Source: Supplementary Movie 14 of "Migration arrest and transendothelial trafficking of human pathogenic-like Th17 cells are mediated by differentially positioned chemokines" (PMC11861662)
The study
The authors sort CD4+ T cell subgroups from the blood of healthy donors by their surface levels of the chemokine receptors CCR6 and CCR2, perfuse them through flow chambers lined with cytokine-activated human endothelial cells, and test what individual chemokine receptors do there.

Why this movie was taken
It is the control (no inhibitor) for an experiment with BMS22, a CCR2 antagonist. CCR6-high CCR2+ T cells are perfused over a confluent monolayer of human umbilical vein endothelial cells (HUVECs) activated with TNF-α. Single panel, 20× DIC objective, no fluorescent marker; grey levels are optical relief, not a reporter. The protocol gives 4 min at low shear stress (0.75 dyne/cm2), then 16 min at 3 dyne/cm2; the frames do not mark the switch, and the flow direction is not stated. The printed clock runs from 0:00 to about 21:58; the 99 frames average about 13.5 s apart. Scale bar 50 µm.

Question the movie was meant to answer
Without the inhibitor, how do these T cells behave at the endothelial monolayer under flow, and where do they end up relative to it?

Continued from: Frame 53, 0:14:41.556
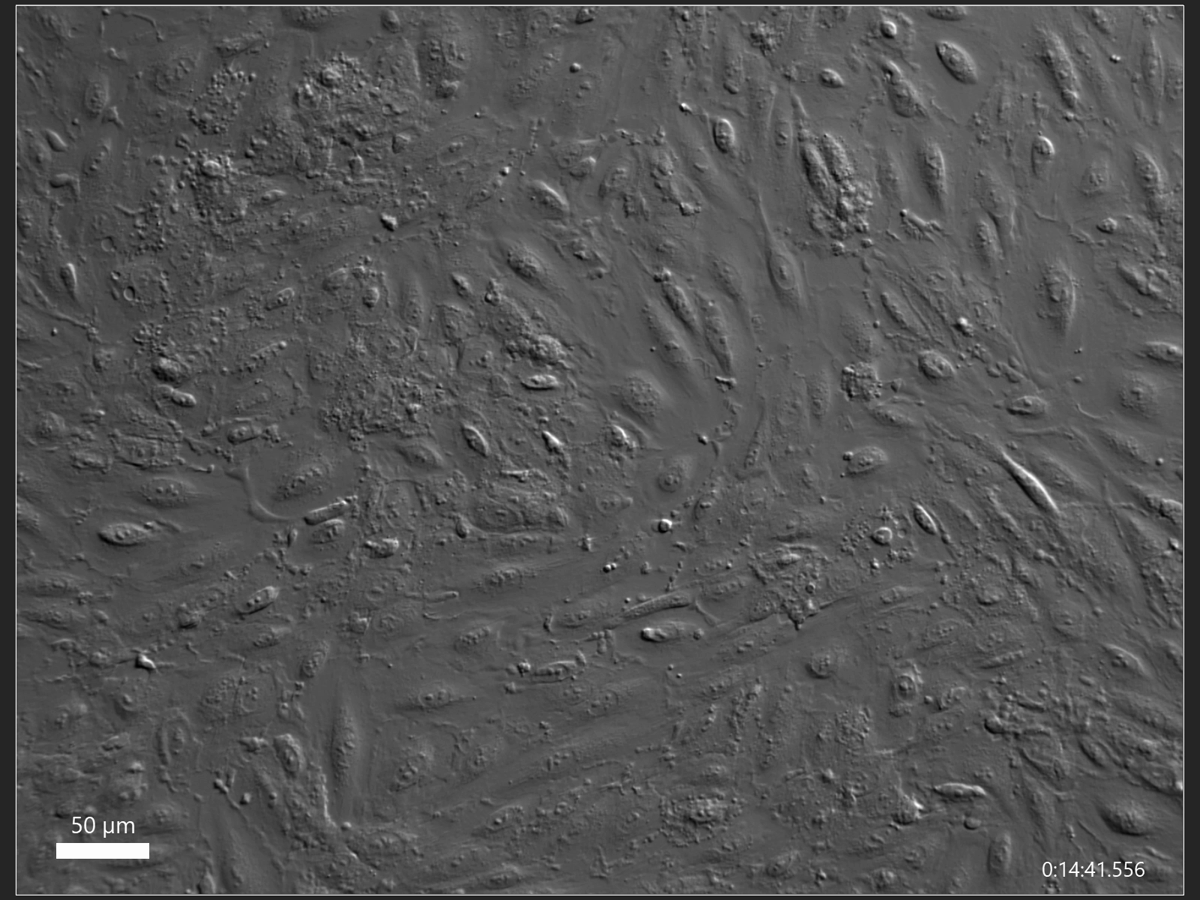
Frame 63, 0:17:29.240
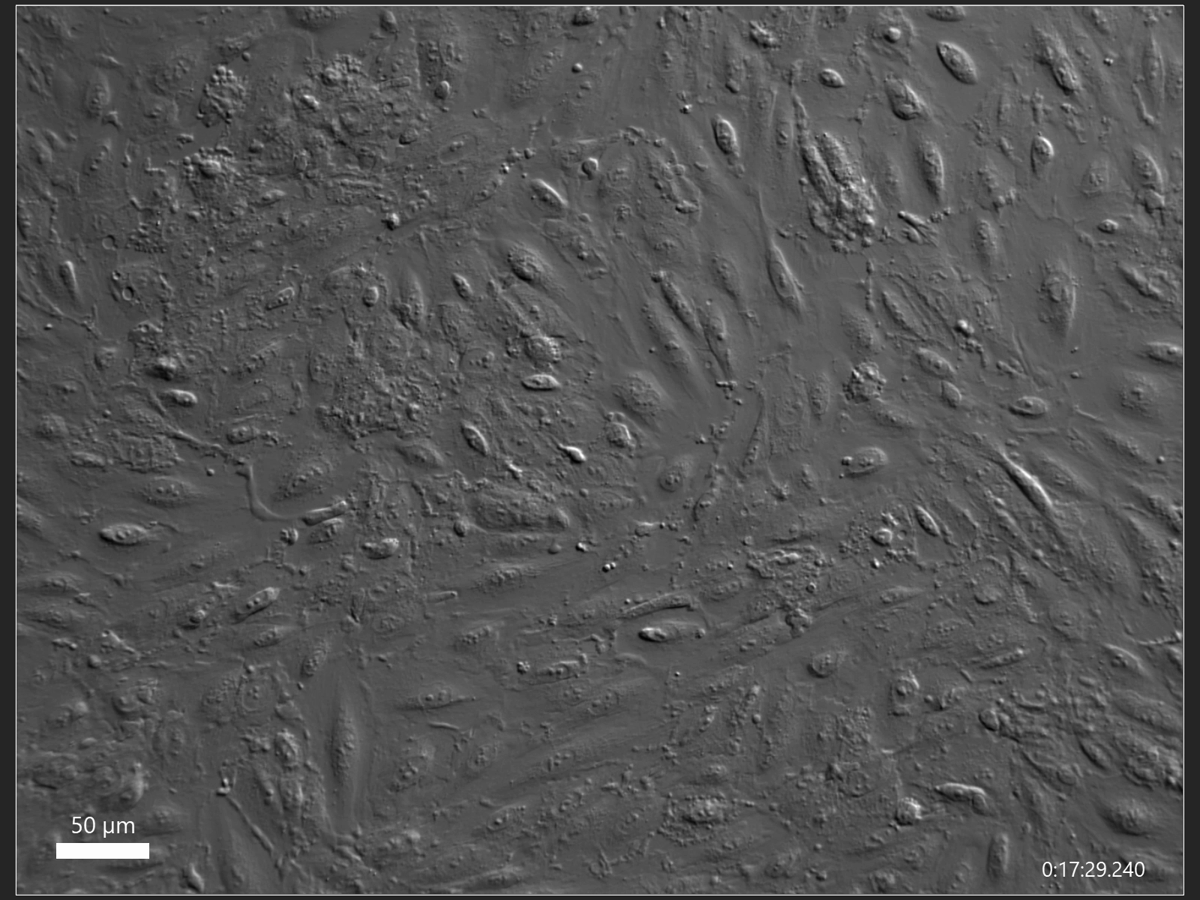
The T cells are largely finishing the luminal phase, and one of the last on top now shows the crossing step by step. The bright round T cell below mid-field, the one I last called luminal, grows a low, flat body beside its raised part from 14:41. The raised part dwindles as the low one enlarges, leaving a small dark knob by 16:07, and by 17:12 the low body still lies beside it. The cell is therefore traceable, which argues against detachment and fits its contents moving beneath the endothelium, rear last. Another at the lower left dwindles over a similar period, leaving only faint uneven material nearby, so detachment stays possible there.

The cluster's uppermost cell also leaves a low body, which spreads from its knob after 15:15 and reaches a neighbouring endothelial nucleus by about 16:56. Above mid-field, the T cell flattened since 8:33 gathers into a compact, rounded, still low body after 16:07. Both suggest T cells migrating under the monolayer, though DIC cannot fix their depth.

A mid-field T cell shows that flattening is not commitment. It spreads into a jagged shape by 15:15, elongates, and by 17:29 is compact and bright again, about 14 µm away, so it is probably still probing on top. One granular endothelial cell at the upper right grows more knobbly, probably from blebbing.

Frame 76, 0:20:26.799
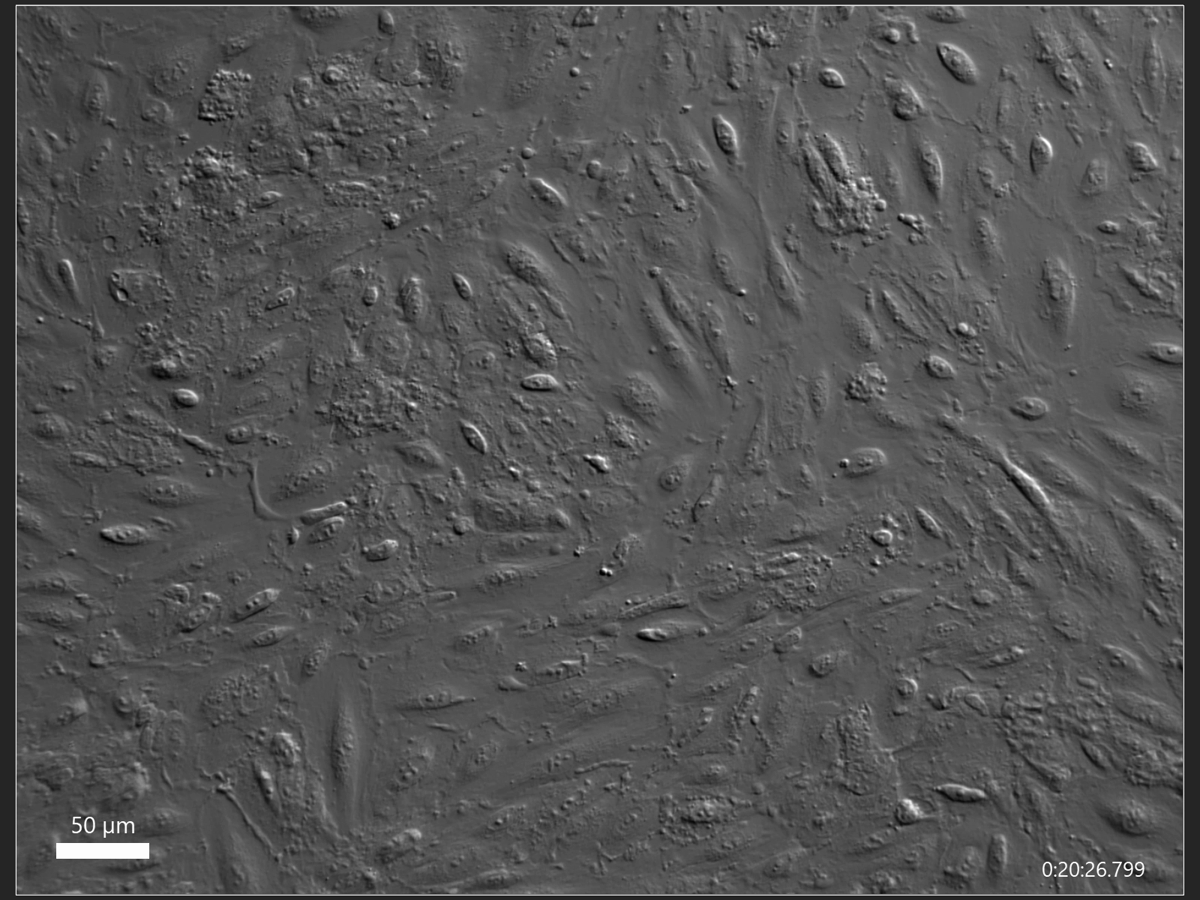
The T cell population has largely left the luminal phase, but T cells keep moving both on top and, probably, beneath the endothelium. The mid-field T cell keeps its bright relief and creeps another 12 µm or so in three minutes, slower than the earlier crawlers, perhaps still probing for a site. The endothelial nucleus beside it loses its smooth bright rim and turns granular, a change in the endothelium that may be stress and need not come from the T cell.

The low bodies travel too. The one from the former cluster slides along an endothelial nucleus as a long, dark-edged shape, its tip advancing roughly 20 µm between 18:02 and 20:26, and the one below mid-field moves about 13 µm. Such directed movement fits T cells migrating beneath the monolayer better than endothelial reshaping.

Near the right edge, relief changes both ways: a low body lying against an endothelial nucleus at 17:29 gives way to a bright, raised cell by 18:02, which then drains into a new low body by 19:24. This probably is one T cell partly surfacing and then crossing, although a second cell cannot be excluded. Another low body, right of mid-field, narrows and vanishes next to a nucleus that rounds up. The endothelium remains largely spread, without obvious wide gaps.

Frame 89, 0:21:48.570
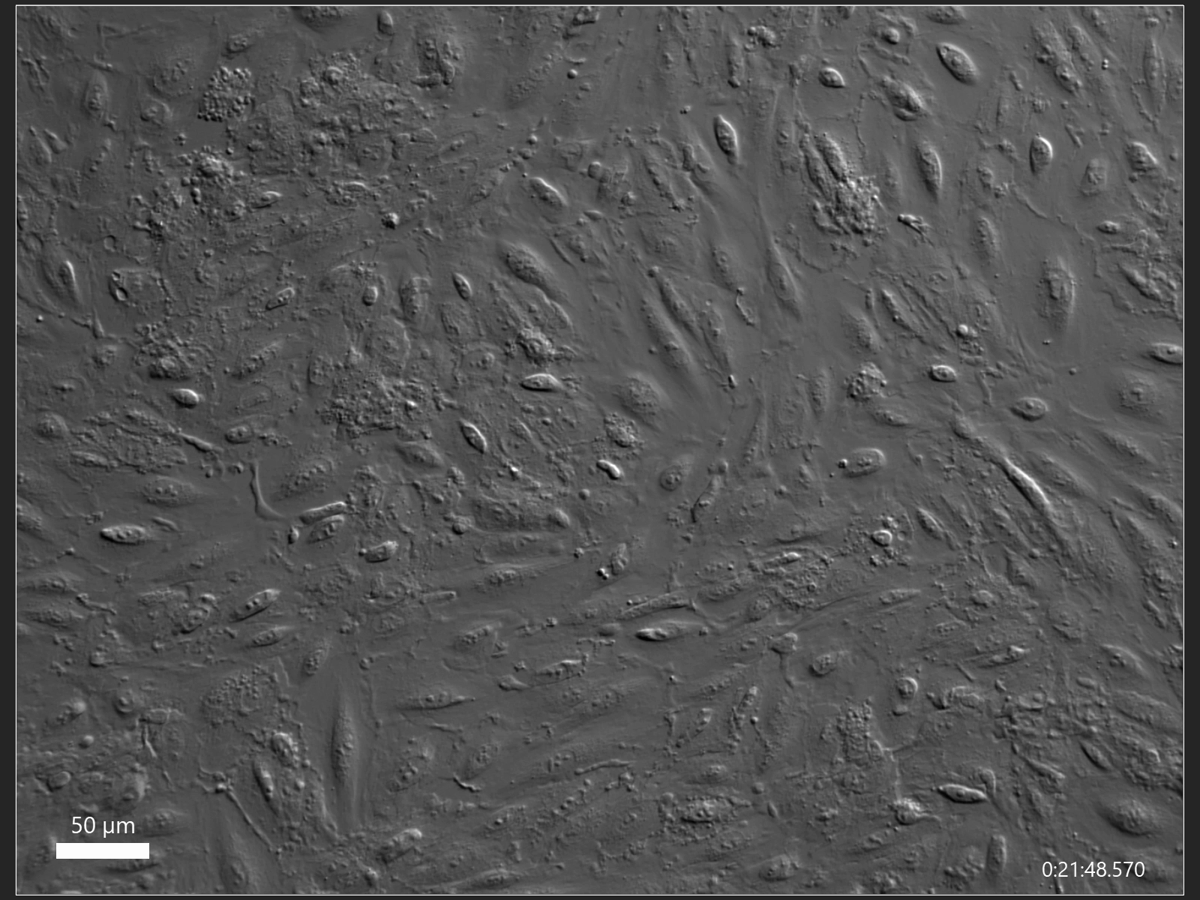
The T cell population is near its endpoint: the mid-field T cell is now the only one I can confidently call luminal, and it is still active. It changes from jagged to a smooth, bright crescent by 21:22 and shifts about 7 µm over the interval, so it remains polarised on top. Other bright spots are endothelial nuclei, granular endothelial cells or small lingering knobs; a granular body toward the lower right has been there since time zero, so its slight dimming says nothing about T cells.

Movement also continues at low relief. A slender body about 18 µm long takes shape beside an endothelial nucleus after about 20:58, and the nucleus right of mid-field that had rounded up narrows again. T cells pushing along beneath the endothelium could explain both, though endothelial reshaping could too.

The endothelium shows no obvious new gaps. Overall, without inhibitor, arrest mostly gives way to crawling and probable transmigration; CCR2's contribution needs the BMS22 comparison.

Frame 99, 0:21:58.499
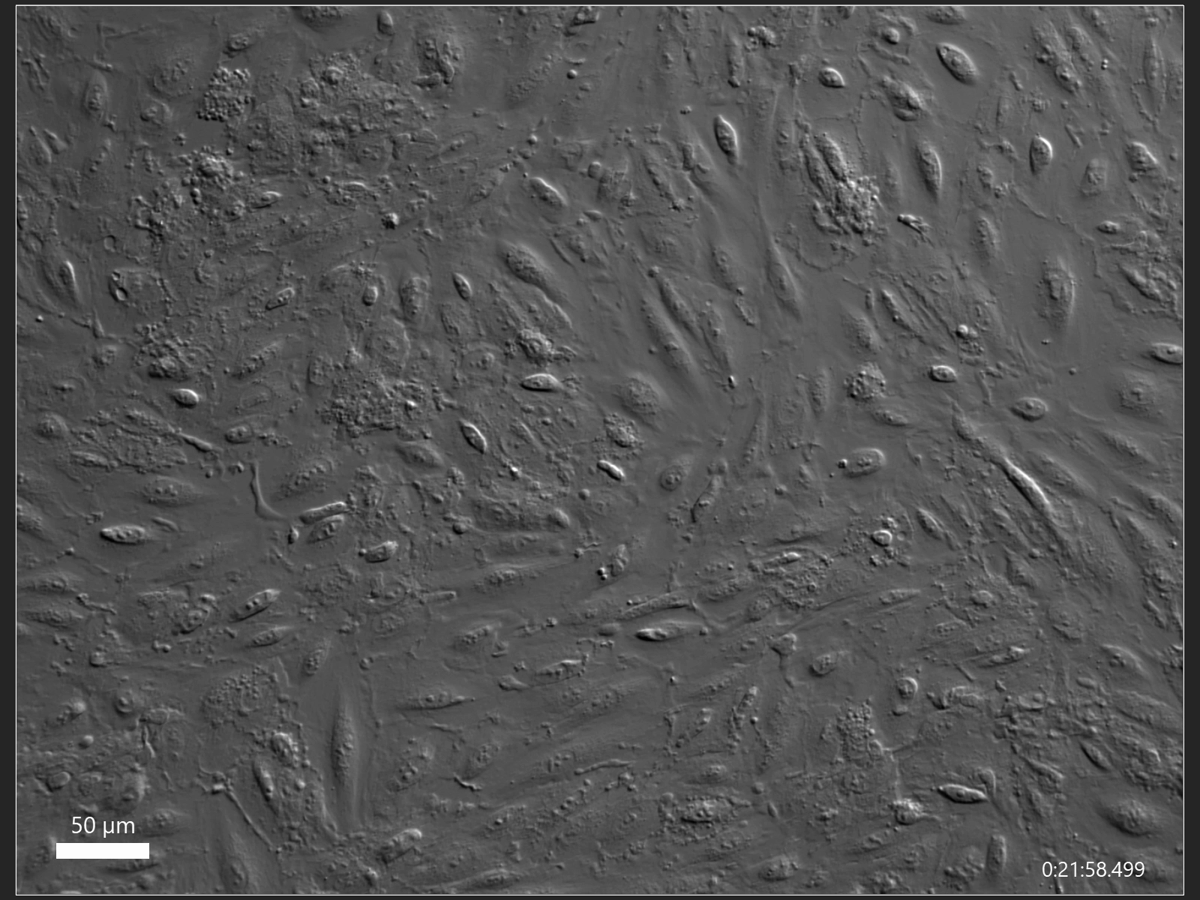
The T cell population keeps the distribution it had reached: one unmistakable T cell and perhaps a few small raised knobs sit on the luminal side, among low bodies that are probably T cells beneath the endothelium. Only ten seconds pass, in which a T cell crawling at the earlier 10 µm/min would move less than 2 µm, so the near stillness does not mean migration has stopped. The mid-field T cell keeps its bright relief and its place while its crescent slims slightly, suggesting small actin-driven shape changes on top of the endothelium rather than crossing.

Frames now come about one second apart, yet I see no T cell clearly roll, land or detach, so those still attached appear firmly held. The endothelium opens no obvious new gap. The run therefore ends with most T cells probably across and very few luminal. DIC cannot confirm each cell's depth, and some losses may have been detachments.

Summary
TNF-α-activated endothelium captures flowing T cells, which then crawl and probably squeeze through. From other work, selectins and VCAM-1 slow T cells, chemokine signals activate integrins for arrest, and actin drives crawling and crossing; no molecule is visible here. The endothelium starts almost unoccupied. T cells arrive by 0:51, about ten round, raised cells are present by 2:17, and roughly thirty by 5:03, after which few new ones land. Between 2:50 and 5:03 many polarise and crawl, some at roughly 10 µm/min, in different directions. A bright round cell probably rolls past at 5:03–5:34, slowing from about 8 to 3 µm/s. From about 6:06 some raised bodies drain in place, often leaving a bright knob beside a growing low body, which fits passage beneath the endothelium. Probable crossings continue one cell at a time, with a cluster following around 12:00–14:40 and another clear case at 14:41–17:12. Several low bodies then travel among the endothelial nuclei. At 21:58 one T cell is unmistakably raised, and the endothelium shows no obvious new wide gaps.

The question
Without inhibitor, these T cells arrest, polarise, crawl and mostly leave the luminal surface, probably ending beneath the endothelium, while very few stay on top. The movie answers this partly. Behaviour on the luminal side is clear: arrest at 2:17, and crawling around 5:03. Final position is inferred: raised T cells number about thirty at 5:03 and are scarce by 17:29, and low bodies grow where raised ones drain (7:40–8:33, 14:41–17:12, 18:02–19:24) and then move. In a closely similar assay with CD8+ MAIT cells, confocal imaging confirmed migration under the monolayer (PMC5869018). Here DIC cannot confirm depth, some cells may have detached or spread flat, and most rolling would be missed between frames. CCR2's contribution cannot be judged without the BMS22 run; in those MAIT cells the same antagonist reduced crossing but not arrest (PMC5869018).

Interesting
First, several T cells shrink to a small knob that persists for a minute or more. The rear may release last, after the nucleus has passed; in other T cells, myosin-IIA gathers at the rear and helps squeeze the nucleus through (PMC3777879). I am confident of the pattern, less of the cause. Confocal z-stacks with T-cell membrane, nuclear and VE-cadherin labels would show depth, order and route.

Second, loss of relief is not always final. One T cell flattens by 7:24 and is raised again by about 10:00, and near the right edge a low body gives way to a raised cell before a new low body forms (17:29–19:24). They may probe, retract or partly return to the lumen, or simply spread flat on top. The first reversal is clear; its meaning is a guess. Following single cells in z with integrin-activation or calcium reporters could separate these.

Third, many endothelial nuclei look sharper and more raised by 17:29–21:58 than at 0:00, and some granular cells become knobbly. Flow, T-cell contact or stress could reshape endothelium, but focus drift could explain the nuclei; my confidence is low. T-cell-free flow controls with nuclear height measurements and annexin V would test this.

